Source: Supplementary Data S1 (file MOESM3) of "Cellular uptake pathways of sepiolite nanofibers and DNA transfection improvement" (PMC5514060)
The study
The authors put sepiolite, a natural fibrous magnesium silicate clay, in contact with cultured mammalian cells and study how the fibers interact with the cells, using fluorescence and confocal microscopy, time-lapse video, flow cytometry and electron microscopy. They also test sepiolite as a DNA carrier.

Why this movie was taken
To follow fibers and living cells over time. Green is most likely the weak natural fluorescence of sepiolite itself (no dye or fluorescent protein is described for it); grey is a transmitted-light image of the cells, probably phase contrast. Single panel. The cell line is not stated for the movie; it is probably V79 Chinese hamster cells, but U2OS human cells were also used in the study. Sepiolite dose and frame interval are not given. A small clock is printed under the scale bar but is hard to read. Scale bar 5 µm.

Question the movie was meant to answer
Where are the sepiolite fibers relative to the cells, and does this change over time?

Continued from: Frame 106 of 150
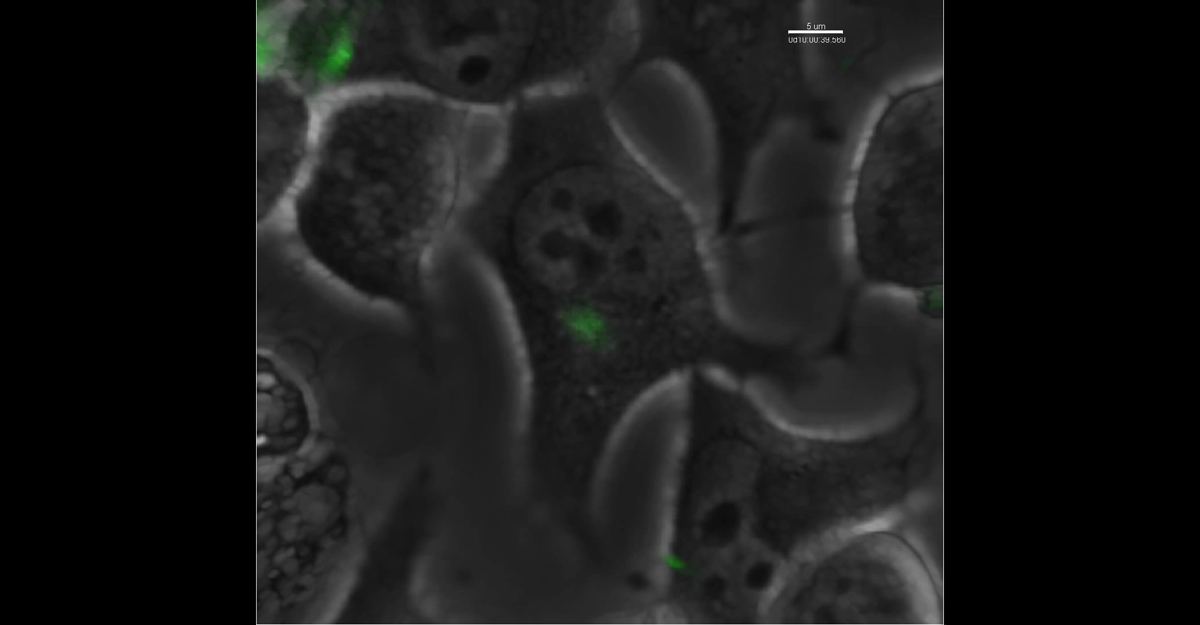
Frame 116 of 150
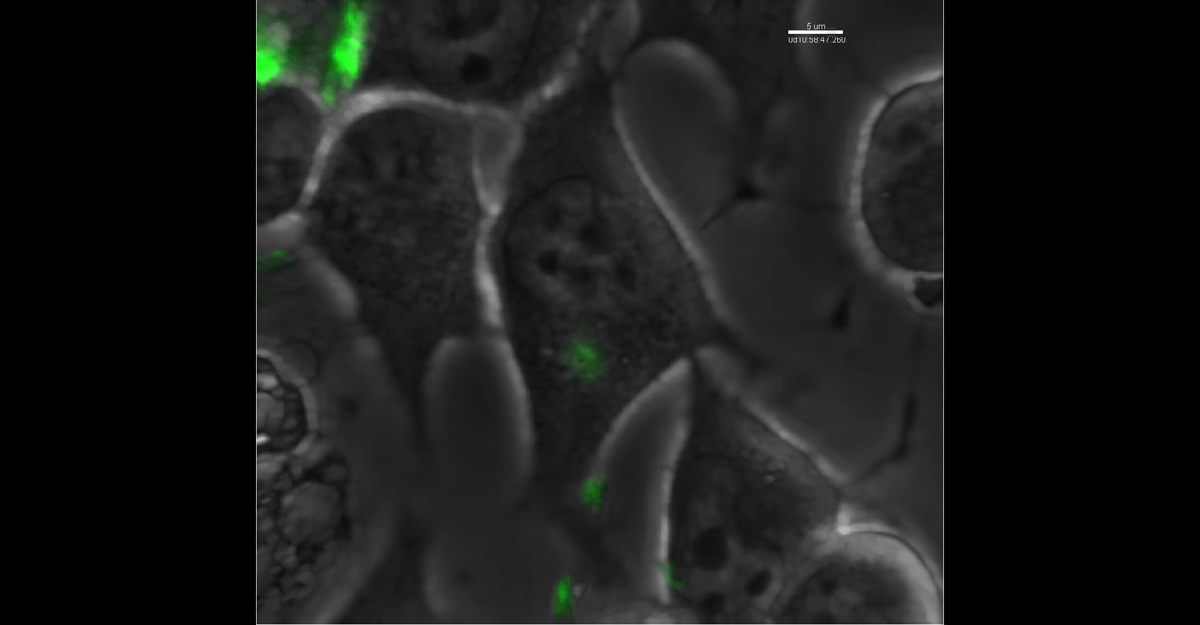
The daughter cell is flattening back into the layer, as expected of a cell re-adhering after division. Over about 58 minutes by the clock, it spread into the lower gap and zipped against the central cell, shortening the opening between them by roughly 9 µm and leaving a narrow seam and a small upper pocket. Rounded protrusions at its leading edge midway gave way to broader cytoplasm. No distinct nucleus is visible yet.

The lower left cell behaves as a dead remnant: its ballooned sphere shrank from about 11 µm to 3 µm and vanished within about 48 minutes, while the vesicles in its body stayed almost motionless.

The central cell gave up ground on its opposite side: its lower right extension withdrew, merging the gaps there and leaving a smoother edge. Its aggregate moved about 3 µm away from the nucleus, remaining cytoplasmic; it and the large clumps brightened together, then the aggregate alone dimmed, so focus or tilt is likelier than clay loss.

Fibers came and went in the gaps; one now touches the central cell's lower edge, though uptake is unproven. Nucleolus-like patches in the right-hand neighbour weaken the earlier suggestion that it was entering mitosis; its clay body still clings to its outer edge.

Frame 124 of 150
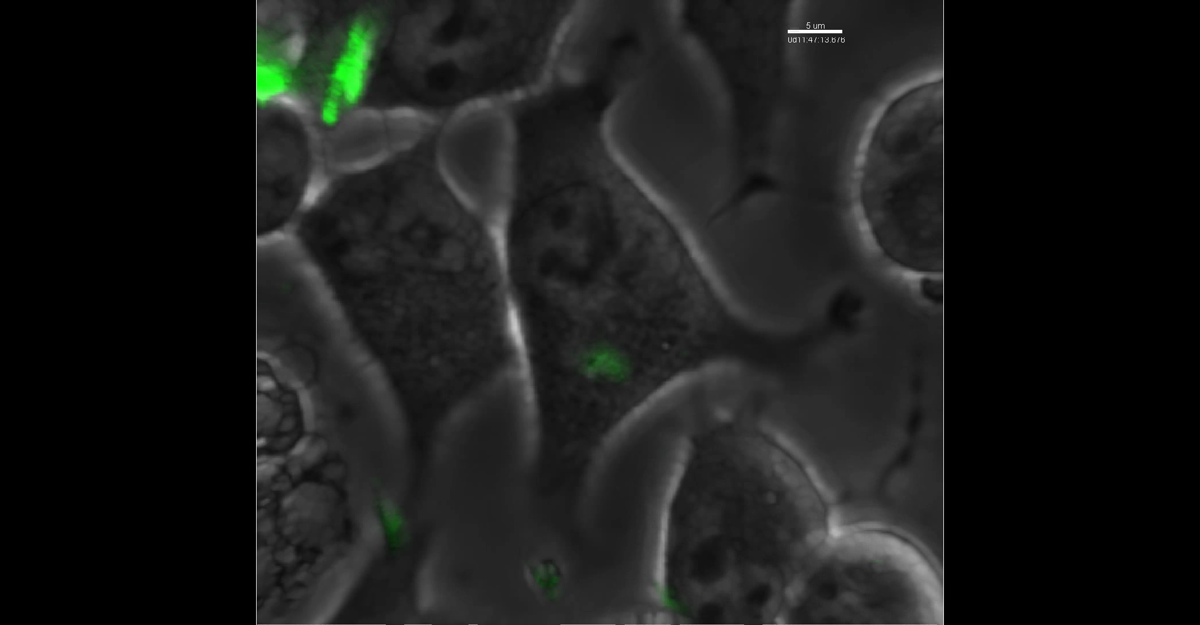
The daughter cell is settling back into interphase: within the last half hour a nucleus-like area with a dark nucleolus emerged in its upper half, consistent with nucleolar rebuilding after mitosis. This strengthens the division reading. Over about 48 minutes the daughter extended its seam with the central cell roughly 3 µm downward but peeled from its upper neighbours. A lens-shaped gap opened there, crossed by a thin strand, probably a membrane tether, and the adjoining pocket widened.

The central cell reversed its lower-right withdrawal, pushing an extension between the smooth gaps. Meanwhile the lower right neighbour let go of its pointed contacts and its edge bowed out, so it is starting to round up with its nucleoli still visible. The central aggregate shifted about 2 µm sideways and stayed cytoplasmic; the nucleus narrowed abruptly at the end, perhaps by turning or a focus change.

The fiber touching this cell's lower edge was gone within 10 minutes, so that contact gives no evidence of uptake. Other clay drifted: a bright aggregate in the lower gap lay roughly 8–10 µm from its previous place at successive time points and then came to rest beside the vesiculated, probably dead cell. A dim particle stayed at the lower neighbour's margin and is probably attached.

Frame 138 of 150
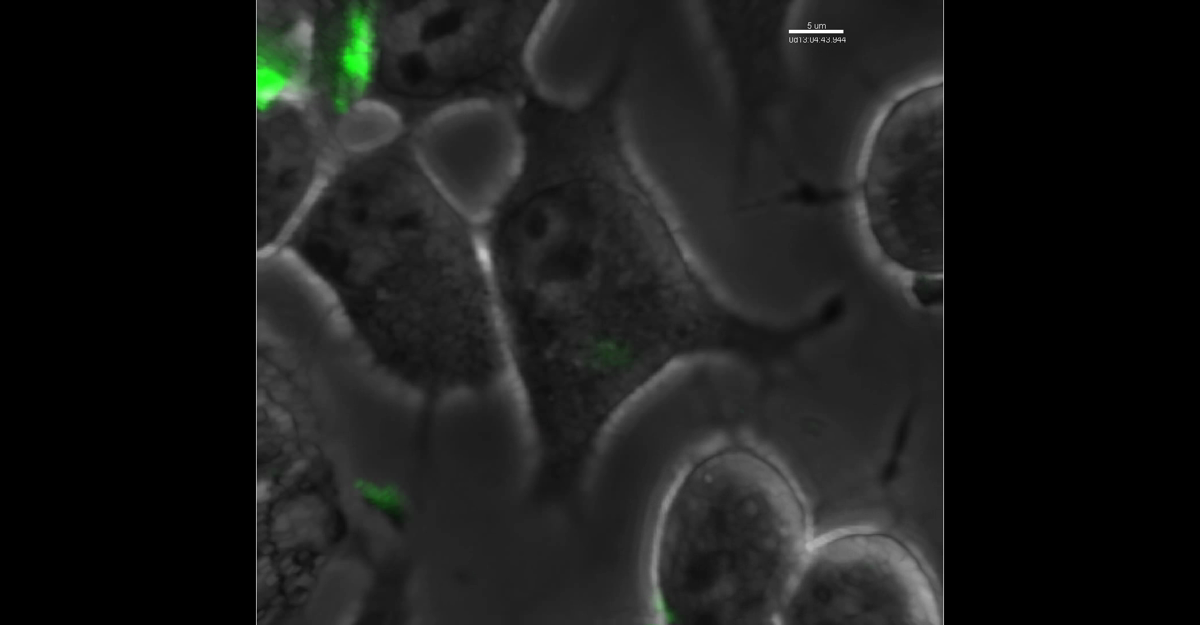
The daughter cell is redistributing its adhesions: over about 77 minutes by the clock it withdrew its lower tail by roughly 10–13 µm, mostly in the first 50 minutes, leaving a thin strand, probably a retraction fiber. Meanwhile its contact with the rounded cell at the field edge, possibly its sister, roughly doubled into a straight seam. The lens-shaped gap above enlarged, then shrank to a small oval as cytoplasm closed in.

The lower right neighbour finished rounding within about 30 minutes, gaining a smooth halo. Its large nucleolus stayed visible well after the cell was round and only blurred later, the reverse of the left-hand cell, whose nucleoli vanished before it rounded. Stress or loss of adhesion therefore fits better than mitotic entry.

The central cell's nucleus still shows a compact lobe in focus, with a faint wider arc beyond it, so the narrowing may be partly optical. Its aggregate barely moved, staying cytoplasmic while dimming, brightening and dimming again, which favours focus changes over loss. Clay near the vesiculated remnant turned but stayed within a few micrometres, as if tethered, whereas the lower-gap particle left within 10 minutes and brief fibers suggest free drift.

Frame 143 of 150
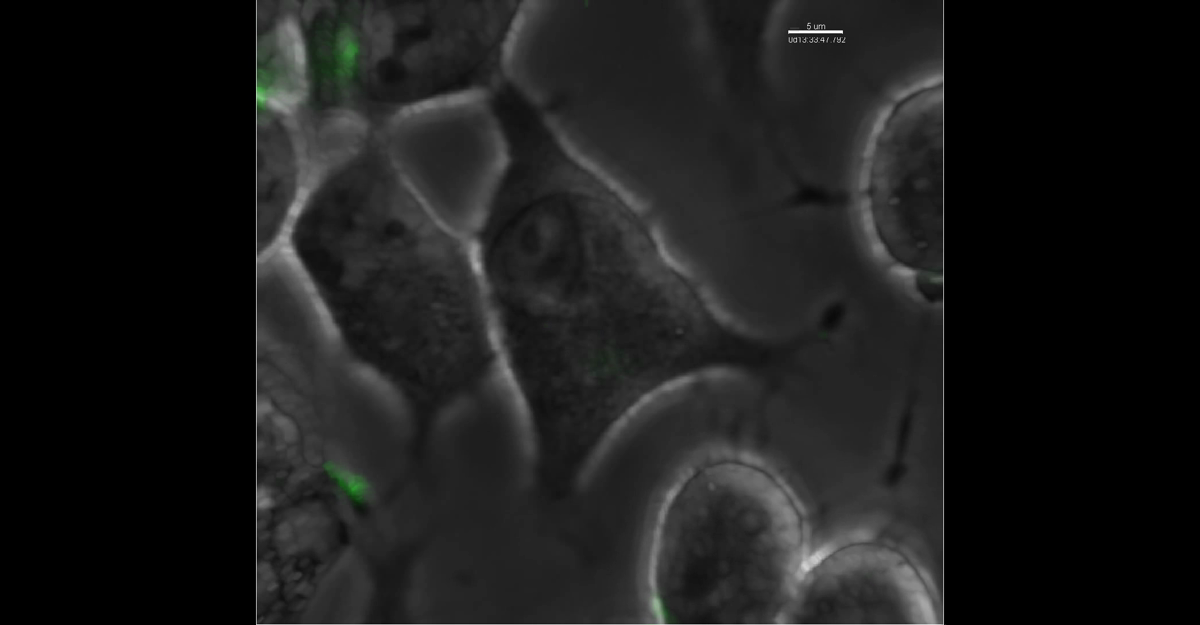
The central cell is retracting its upper right side and becoming more angular. Over about 29 minutes by the clock, the cytoplasm separating two lobes of the gap withdrew, mostly within the first 10 minutes, merging them. Short spikes, probably retraction fibers, briefly marked the old edge, and a narrow arm still reaches the upper neighbour. Actomyosin contraction with local loss of adhesion would explain this. Its seam with the daughter cell opened at the top, then re-closed within about 10 minutes, so that contact still holds. The daughter's blunt lower edge became tapered.

The central aggregate is now barely detectable but has not visibly moved. The large clumps dimmed too, whereas clay beside the vacuolated cell stayed bright and shifted about 3 µm toward it, again favouring focal differences over loss. The nucleus looks smaller and sharper, perhaps for the same reason.

The rounded lower right cells stayed round without a furrow, so division remains unproven.

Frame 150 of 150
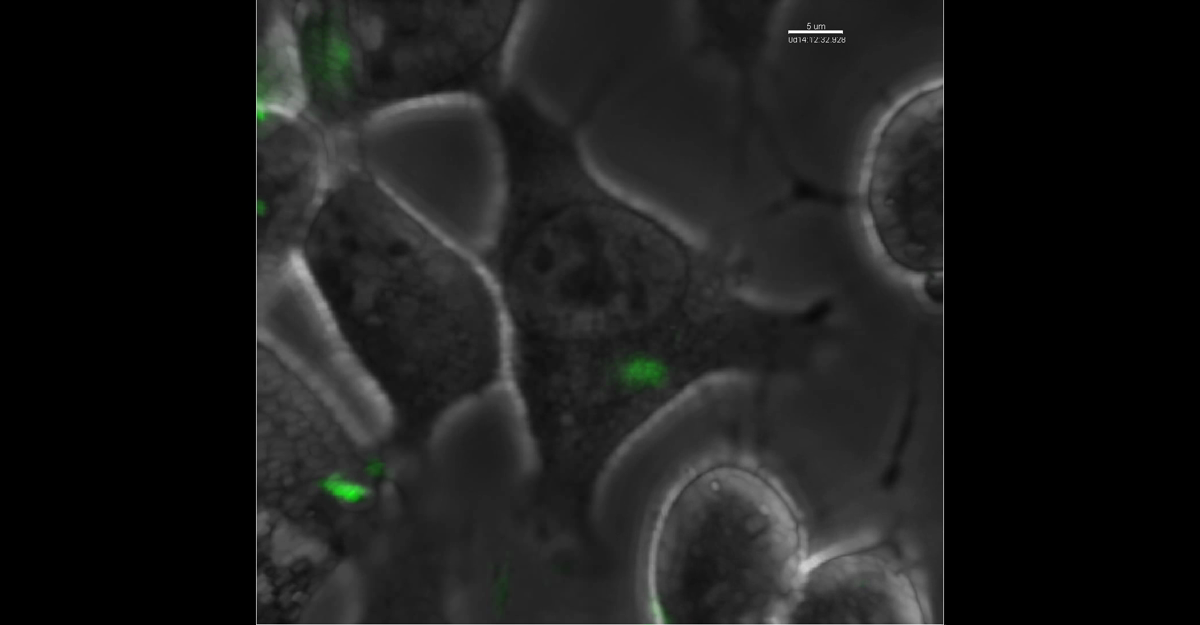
The central cell has reversed its retraction and ends the movie still carrying its sepiolite in the cytoplasm. Over about 39 minutes by the clock, its upper right margin grew small protrusions, then a broader lamella that again split the gap into lobes, as expected if actin-driven spreading and new adhesion regained ground. Its nucleus regained a wide oval outline with several nucleoli over the last 20 minutes, while the aggregate brightened and shifted about 3–4 µm the same way, clearly below the nucleus. This recovery supports defocus over clay loss; no nuclear entry is seen.

Finely granular cytoplasm with a sharp margin advanced toward the daughter at the lower left, narrowing their gap to a slot, while coarse vesicles of the dead-looking cell are still visible below it. It probably belongs to another cell spreading over the remains. Clay at its front stayed nearby and now shows a smaller companion piece, perhaps a detached fragment.

The daughter's seam with the central cell held. The rounded cells at the right remain unfurrowed, one with its clay body still at its outer edge. Fibers still appear briefly in the gaps, so mobile extracellular clay persists beside the cell-associated aggregates.

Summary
Cultured cells remodel actin and adhesions, moving surface-bound or engulfed particles with them. Over 14 h 12 min, these cells repeatedly opened and resealed contacts while sepiolite drifted, stuck or travelled with them. A ragged aggregate lay in a cell-free gap for about an hour; by 1 h 25 min similar clay overlapped the central cell. At about 3 h it sat in a sharply outlined pocket beside an indented nucleus; the dent later reversed. By 6 h 08 min it lay clear of the nucleus and, despite focus-like brightness changes, stayed over cytoplasm to the end.

A left-hand neighbour rounded up by about 8 h 13 min and furrowed near 9 h 20 min. One daughter spread beside the central cell, showing a nucleolus by 11 h 47 min. Between 9 h 12 min and 9 h 22 min the lower left neighbour abruptly broke into coarse vesicles; a sphere about 11 µm wide ballooned from it and shrank away within about 80 minutes, so it probably died. Cells at the right and lower right ended rounded and unfurrowed. Large clumps shifted with nearby cells, partly leaving the field.

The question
The movie answers this partly. Visible sepiolite occupied three places: drifting in gaps (frames 1 and 94), at cell margins (frames 124 and 150), and over cytoplasm (frames 65–150). It changed over time: one aggregate apparently moved from gap to central cell between frames 1 and 16, although that transfer was not followed continuously. Its pocket in frame 33 and joint movement with the nucleus make internalization likely. Deep surface attachment remains possible, because one plane without a membrane marker cannot exclude it. The right-hand neighbour's clay went the other way: long seen over its cytoplasm, it reached the margin by frame 99 and stayed on the outer edge as that cell rounded, so it may have been surface-bound or in a vacuole at the edge. Early overlap with the nucleus resolved, so nuclear entry is not supported for visible clay. Single fibers may be invisible, and the uptake route is unknown.

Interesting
1. The central nucleus dented around the aggregate (frame 33), then regained a smooth oval (frame 50). Stiff cargo may press on the nuclear envelope. I am moderately confident of indentation, less of its cause. Confocal stacks with lamin and membrane markers could test contact and enclosure.

2. The left-hand cell lost its nucleoli before rounding, stayed round for about an hour and then furrowed; the right and lower right cells rounded with nucleoli still or again visible and never furrowed. The first is very likely division amid clay; the others look more like stress or lost adhesion than mitosis. Histone and tubulin reporters, with clay-free and unilluminated controls, would separate these.

3. The lower left neighbour collapsed within one 10-minute step (frames 97–99), ballooned, and then lay almost motionless; late cytoplasm there probably belongs to another cell crossing the remains. Lytic death is likely, but its cause is unknown: clay, imaging light and chance all remain possible, since no clay-free movie is available. A viability dye, with and without sepiolite and illumination, would distinguish these.

